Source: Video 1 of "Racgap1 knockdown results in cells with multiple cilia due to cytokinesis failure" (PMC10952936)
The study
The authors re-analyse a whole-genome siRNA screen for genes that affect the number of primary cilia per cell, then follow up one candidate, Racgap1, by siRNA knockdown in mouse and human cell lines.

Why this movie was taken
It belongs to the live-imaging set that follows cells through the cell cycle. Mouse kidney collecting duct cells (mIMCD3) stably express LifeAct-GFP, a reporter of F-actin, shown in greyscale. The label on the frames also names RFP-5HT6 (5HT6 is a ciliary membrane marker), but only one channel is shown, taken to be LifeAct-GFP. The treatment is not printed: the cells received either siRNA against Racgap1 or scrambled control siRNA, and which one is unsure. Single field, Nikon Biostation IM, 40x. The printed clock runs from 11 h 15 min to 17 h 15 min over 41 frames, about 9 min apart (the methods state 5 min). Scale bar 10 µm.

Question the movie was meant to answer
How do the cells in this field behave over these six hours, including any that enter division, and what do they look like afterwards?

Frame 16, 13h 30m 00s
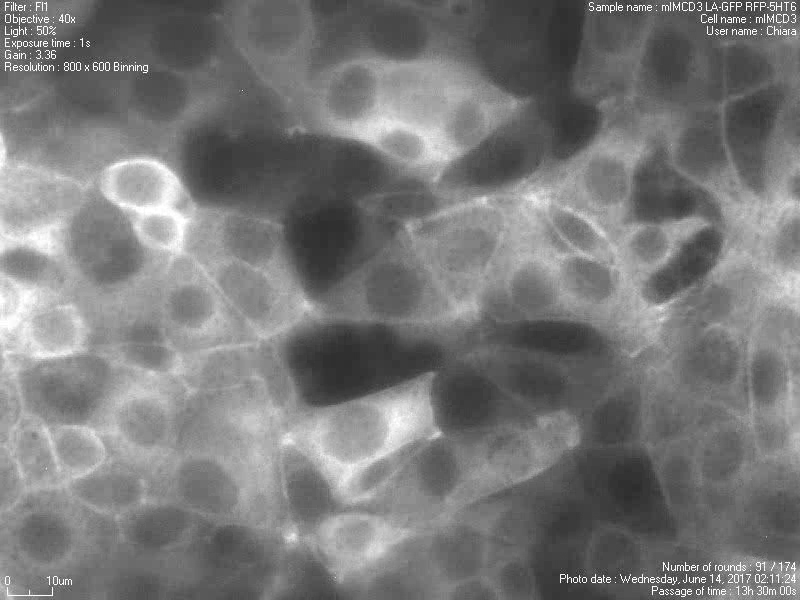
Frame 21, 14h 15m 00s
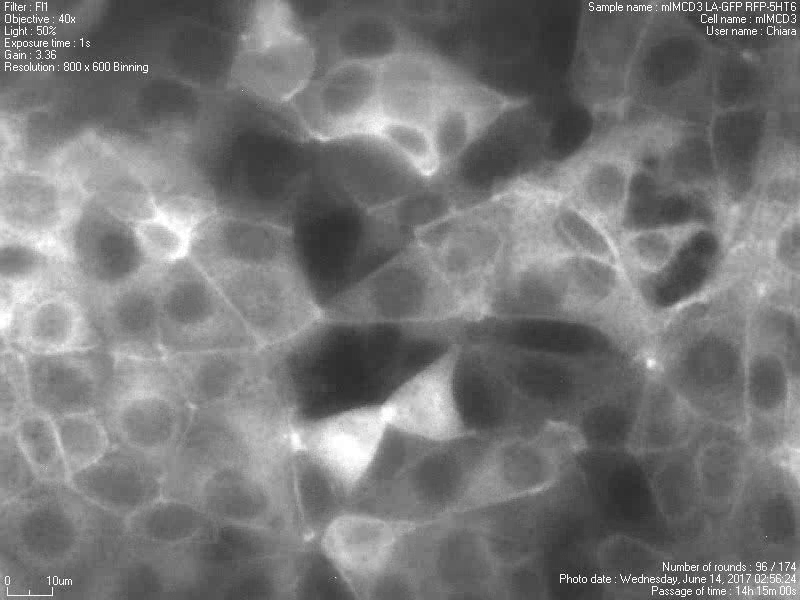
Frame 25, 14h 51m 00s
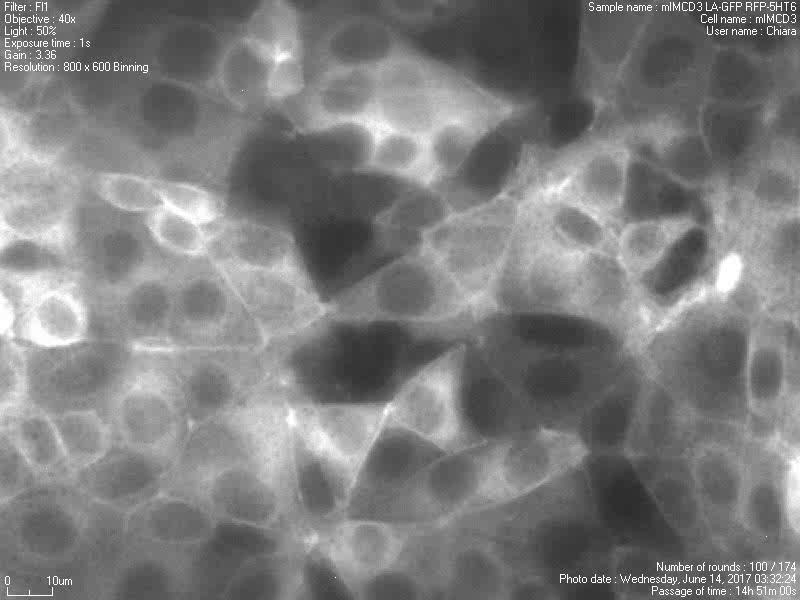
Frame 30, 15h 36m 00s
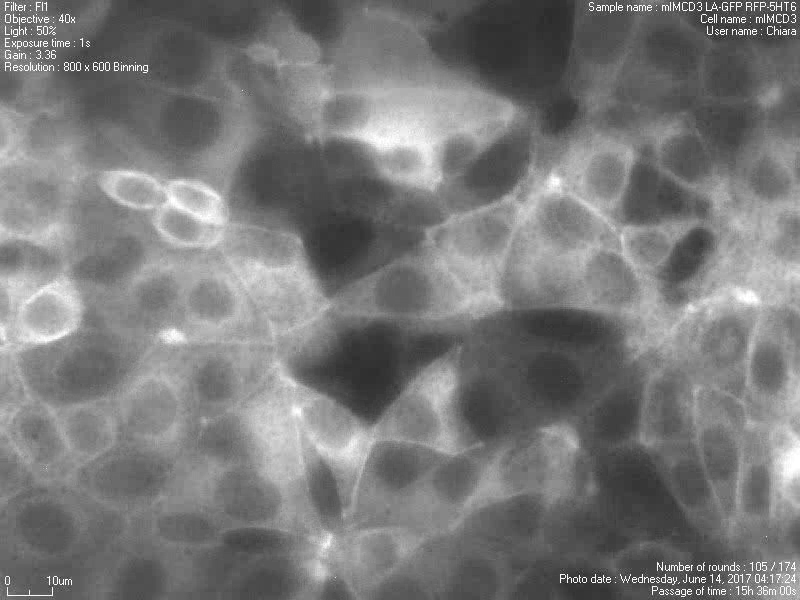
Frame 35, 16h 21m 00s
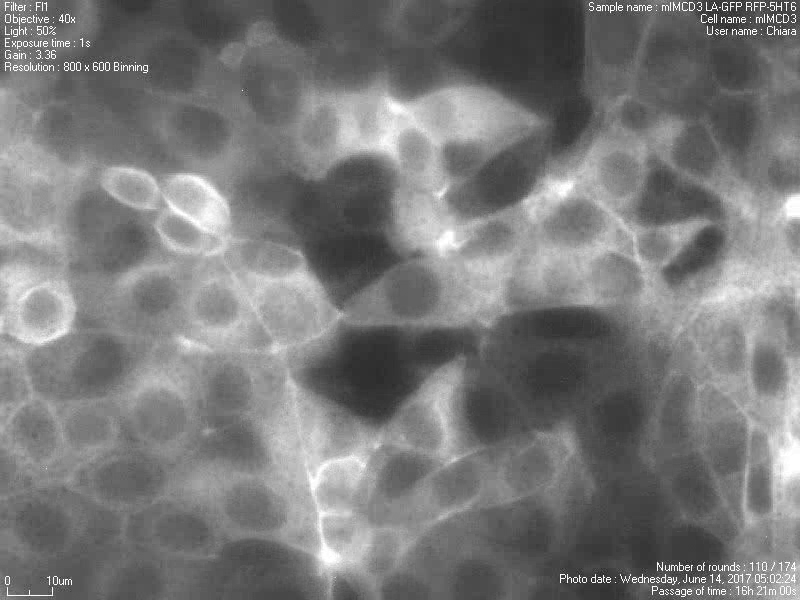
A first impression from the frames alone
A newborn daughter loses its exposed surface after an apparently successful division and ends as a migrating F-actin spot, then a band. Frames show the left daughter narrowing to a strip, a lens (about frame 25) and a compact bright spot (about frames 30-31), which later stretches into a band beneath the cell above, while its sister stays flat and nucleated. Shrinkage to an F-actin-rich spot is what apical constriction or delamination would give, and epithelia are known to lose cells this way when crowded. Loss of only one sister within about three hours of cleavage is not explained by the background. Inference: crowding or unequal junction inheritance may eject or bury one daughter. Sliding under a neighbour is the main alternative.

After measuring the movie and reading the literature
A daughter's actin patch shrinks; its nucleus persists
In one division in a control kidney-cell layer, one daughter's actin-outlined patch shrinks over about two hours to a compact bright spot, but the nucleus followed from that daughter crosses the neighbour's border and is still intact when the movie ends.

The limits come first. This is one daughter of one division, in one widefield channel. Depth, apical identity and viability cannot be tested here, and no cause is shown.

The mother divides at frames 6-9, and the left daughter has a clear nucleus at frame 10. From frame 13 the two F-actin ridges bounding its visible patch draw together, from 34 pixels apart to 19 at frame 19, 11 at frame 25 and a single line at frame 27. The remaining lens shortens from 51 to 24 pixels by frame 31 and brightens. The first reader saw this correctly. From frames 23 to 32 the lens's total signal is roughly steady, as compaction would give; but it rises before that and falls afterwards, so compaction is not the whole story.

The first reader's claim that the cell is lost does not hold within the clip. The nucleus followed from inside the daughter moves up and crosses the straight border at frames 13-18, with the thin actin line running across it. By frame 19 it lies above the border. Tracking forward to frame 41 and backward gives the same path. One of the 'paired nuclei' used as a landmark is, most likely, that of the very daughter thought to be lost. Its area dips by about a fifth and recovers, with no break-up.

Several results count against this reading. A dim blob lay nearby before division, the nucleus darkened sooner than its sister's, and two minima appear while the border cuts the disc. Bridging the line restores one disc, so a swap of nuclei is unlikely but not excluded. Late on, the bright spot lies nearer the right-hand neighbour's nucleus than the daughter's, so its ownership is uncertain. The late band is mainly brightening round that neighbour's nucleus, added beside the spot.

The likeliest account is a surviving daughter that slid past an overlapping neighbour. Active surface shrinkage and slow delamination remain possible.

The movie matches the scrambled-siRNA row of Figure 6a, so this is very likely control behaviour and says nothing about Racgap1. What I read of the paper does not mention it. It occurred in one of two divisions well followed here, and not in the one followed in Video 2. The nearest known case, in zebrafish, shows an apical face shrinking to an actin-rich point while the cell lives. Confocal stacks with ZO-1 and H2B in control mIMCD3 cells, counting daughters, would decide it.

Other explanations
1. True delamination or extrusion of the daughter (first reader). For: the patch shrinks to an F-actin spot within about 3.5 h of cleavage. Against: the nucleus stays visible, of similar size and contrast to its neighbours, no rounding or debris to f41. Slow delamination finishing after the clip is not excluded. 0.10.
2. Nuclear identity swap: a neighbour's nucleus comes into focus above the line while the daughter's fades below it. For: weak dim blob at (110-128,330-345) at f1-9 (score 7-19); two minima either side of the line at f14-18 at the finer scale; early darkening compared with the sister. Against: a bright line across one disc gives two minima; bridging it leaves one disc of 1288-1417 px, 46-51 px tall, at f14-18; no sharp nucleus above before f10 and none below after f18. The disc is 3-8 px taller at f16-18 than the 43 px at f13, which a second nucleus could also give. 0.12.
3. The shrinking patch is a gap between two neighbours' overlapping edges rather than the daughter's own surface. Not separable from the best explanation in one focal plane; counted within the sliding/overlap share.
4. Drift, focus or compression as main cause: drift <=0.7 px per frame, change is local. 0.02.
5. Fusion with the sister: the sister keeps one nucleus on a separate path. 0.02.
Other: 0.04.

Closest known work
Nearest opened: PMC8460252 (passages): zebrafish dorsal forerunner cells shrink the apical face to a ZO-1/F-actin punctum while the body moves below and stays attached. Same: an actin-rich outline shrinks to a spot and the cell lives. Differs: embryo, programmed, shown in z-stacks, not tied to a just-finished division. What is left as new is only the setting: one newborn daughter in a flat mIMCD3 culture.
PMC12185762 (opened passages): Xenopus epidermis reduces apical size by macropinocytosis under crowding, reducing the need for extrusion. Same: area lost without cell loss. Differs: ruffles of about 9 min, embryo, no link to a new daughter in the passages read.
PMC10173786 (opened passages): lamellipodia-like actin folds at MDCK junctions, with LifeAct. Same: protrusive kidney-cell borders. Differs: folds of about 0.8 µm; no daughters.
PMC5702049 (not opened, abstract only): in intestinal organoids 30% of sisters separate after cytokinesis.
PMC11378474 (not opened, abstract only): review of live extrusion under crowding.

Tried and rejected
A local Otsu nucleus tracker merged nuclei and by f39 swapped the right-hand neighbour onto the daughter's nucleus; replaced by a Laplacian-of-Gaussian tracker that retraces itself backward. The first lens segmentation lost the object from f31; the seeded half-maximum measure that replaced it is contaminated at f36 and f41, and its seeds were placed by eye. Simple compaction of a fixed amount of actin was my first reading; the rise before f23 and fall after f33 limit it to f23-32. I doubted that the dark nucleus was the daughter's because it darkened sooner than the sister's; the track and the bridged-disc test favour the daughter without proving it. No depth can be got from the single channel.

